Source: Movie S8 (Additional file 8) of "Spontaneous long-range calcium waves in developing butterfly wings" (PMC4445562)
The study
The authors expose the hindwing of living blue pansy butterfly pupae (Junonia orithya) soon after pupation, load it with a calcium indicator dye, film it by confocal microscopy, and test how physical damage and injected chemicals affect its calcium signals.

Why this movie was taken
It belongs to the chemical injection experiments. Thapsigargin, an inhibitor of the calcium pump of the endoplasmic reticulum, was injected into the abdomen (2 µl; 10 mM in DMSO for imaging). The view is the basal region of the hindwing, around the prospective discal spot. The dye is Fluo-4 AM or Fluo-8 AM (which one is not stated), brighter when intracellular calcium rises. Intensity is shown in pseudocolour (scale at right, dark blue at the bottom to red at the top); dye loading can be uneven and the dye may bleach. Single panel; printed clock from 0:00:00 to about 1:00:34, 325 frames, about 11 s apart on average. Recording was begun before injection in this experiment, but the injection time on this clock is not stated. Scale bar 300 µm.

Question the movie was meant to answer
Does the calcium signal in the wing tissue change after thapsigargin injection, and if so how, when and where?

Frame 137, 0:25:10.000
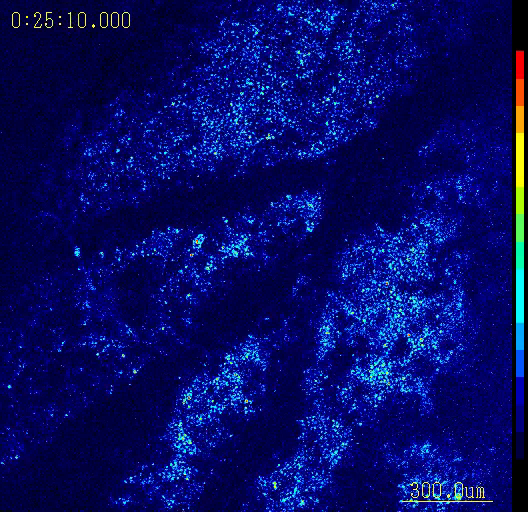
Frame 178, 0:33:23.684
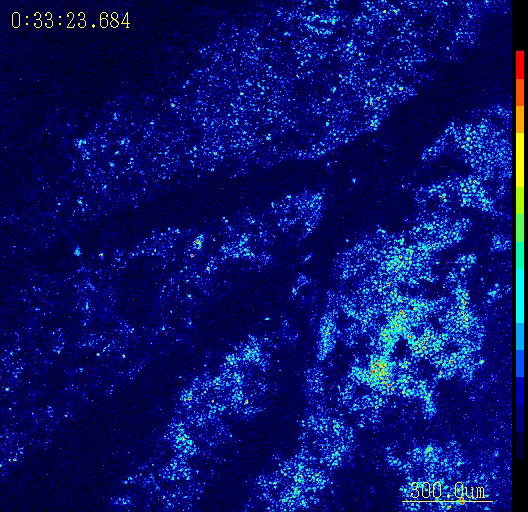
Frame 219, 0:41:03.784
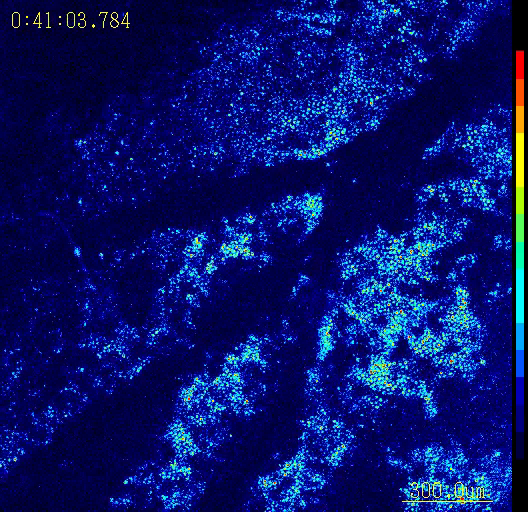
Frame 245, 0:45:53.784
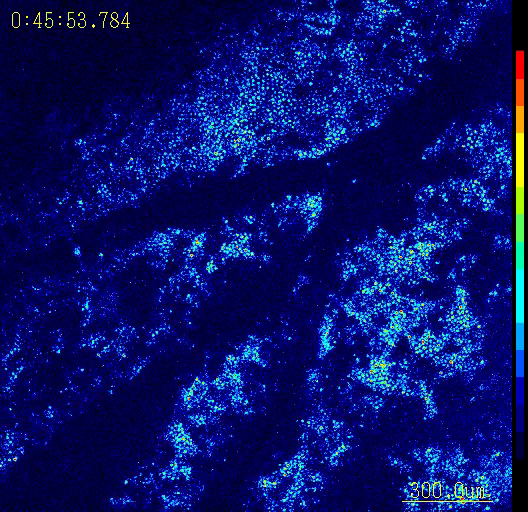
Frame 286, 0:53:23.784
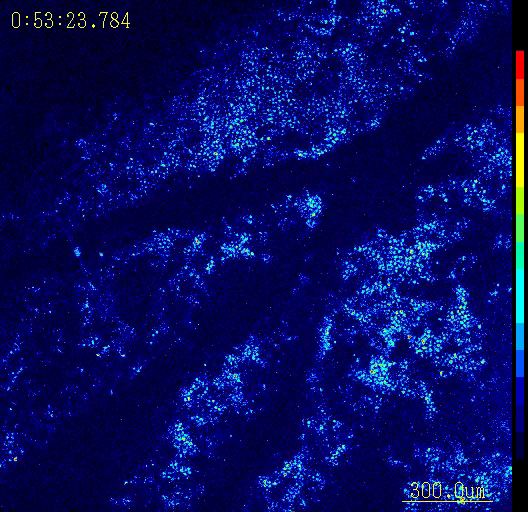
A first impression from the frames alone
One lasting calcium rise recruits the fields in sequence over about 15 minutes and crosses vein spaces. Seen: over fixed tissue, the lower and middle far field brightens from about 30:40. The central field and narrow tip follow at about 34:00-34:40, the large field's margin at about 35:30 and its interior at 40-46 min. Cells stay raised for minutes, and the early responders show the strongest rise. Established: SERCA block lets stores leak without refilling and can trigger store-operated entry. Inference: uneven arrival of thapsigargin, or relay through sensitised cells. The order is unusual because the signal crosses dark vein spaces and covers the first few hundred micrometres several times faster than the rest. Injection time and a DMSO control are missing, so cause is open.

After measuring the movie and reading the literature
Thapsigargin calcium rise reaches wing cells in order
In one butterfly pupa, after a calcium-pump blocker was injected into the abdomen, a lasting calcium rise reached wing cells in order, with a slowing front from one side and later a less certain one from the other, most simply because the drug arrives at different times.

The test that would settle the cause, tracer and thapsigargin in the same animal with a relay blocker, cannot be run here, and only one thapsigargin movie is available. What follows is therefore a secure description of one animal and an inferred cause.

Thapsigargin blocks the pump that refills the endoplasmic reticulum, so a calcium rise is expected. Its order across the wing is real: 885 of 1,123 cell-sized spots rise for at least 3 min after injection, against 79 by the same criterion before it, on tissue stable to a fraction of a pixel. A stricter tile test gives 54% after injection, 1% before, and 0-6% in two undrugged movies. The far field rises near 33 min on the clock, the central field and narrow tip near 34.4, the large-field margin at 35.2 and interior near 44.

The first reader's single sequence needs changing. From 30 to 40 min, 350 of 408 usable spots show travel to the upper left, slowing to about 0.6-0.9 um/s. From 42 to 47 min, 79 of 132 point the opposite way, while 49 still point upper left. Difference images show two edges closing on a last island, but the upper-left side has few bright spots, and the spot fit in the middle is poor (R2 0.22). I keep the second front as likely, not certain. The front lies oblique to the vein between narrow and large fields and runs along both sides, so it need not cross it. Strongest-first mostly vanishes after baseline correction.

Two items called missing are in the paper: zero time is clock 28:10 (Fig 5d), next to a recording gap and focus step, and DMSO alone (n = 3) gave no change. Fig 5e plots staggered rises in three regions without comment.

For cause, Fig 5a is the best clue. Rhodamine in another animal fills lower-right and middle compartments by 6-9 min, leaving the upper left dim at 15 min. By eye this resembles the thapsigargin order, though it shows no second front. Uneven haemolymph delivery followed by each cell's own response is most likely, about 75%. Against it, no diffusion law fits, and narrow-field speed may rise again late. Relay stays possible: speeds overlap spontaneous waves, and the paper draws meeting waves that annihilate.

The practical message is modest. A single region's response time probably reports delivery, and differs by about 11 min in one view. Central-field waves were already fading before injection, so their loss is not wholly attributable to the drug.

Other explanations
Cell-to-cell relay, alone or on top of delivery, about 17%: for - speeds overlap spontaneous waves at 1-10 um/s, which the paper says decelerate, and Fig 7b draws meeting waves that annihilate; against - lasts minutes rather than about 1.5 min (one wave timed), slows below 1 um/s, near-aligned on both sides of a vein, tracer has a similar late zone. None of these is decisive.
Regional difference in drug sensitivity or stores, about 5%: for - order follows wing regions; against - smooth gradient within fields.
Focus, drift or bleaching, about 2%: real step at frames 155/156 at the right edge only; later rises are on registered tissue.
DMSO or injection stress, about 1%: Fig 5h, n = 3, reported no change, one trace shown.

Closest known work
PMC4445562 (source, opened), the nearest: same movie, staggered ROI traces and staggered rhodamine arrival. Left as new: the spatial arrival map, slowing and late opposite direction, in one animal.
PMC11856899 (opened, passages): same species; haemolymph cells supplied along wing veins, possibly base to periphery; calcium oscillations at wounds; no thapsigargin imaging.
PMC4980486 (opened, search-word passages only): fly wing-disc calcium waves; abstract names InsP3R and SERCA; no drug-arrival front in what was read.
PMC8444497 (opened, passages): tidal haemolymph flow in lepidopteran wing veins, which could bring drug from two sides; adult wings.
PMC10036482 (not opened, abstract only): complex haemolymph flow in grasshopper wings.
Searches found no matching thapsigargin front.

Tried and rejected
One monotonic front (79 of 132 late spots run the other way). Root-time diffusion law (not informative). Speeds from the mis-detected scale bar (discarded). Far field + central fit of 6.7 um/s (R2 0.33) and large-field 39-41.5 min fit of 8.0 um/s (R2 0.14): too poor to use. Strongest-first claim (mostly lost on baseline correction). Focus artefact as sole cause. Clean abolition of waves: central-field wave prominence was already falling 0.19, 0.15, 0.12, 0.06 from 11.6 to 25.9 min before injection, so run-down may contribute.

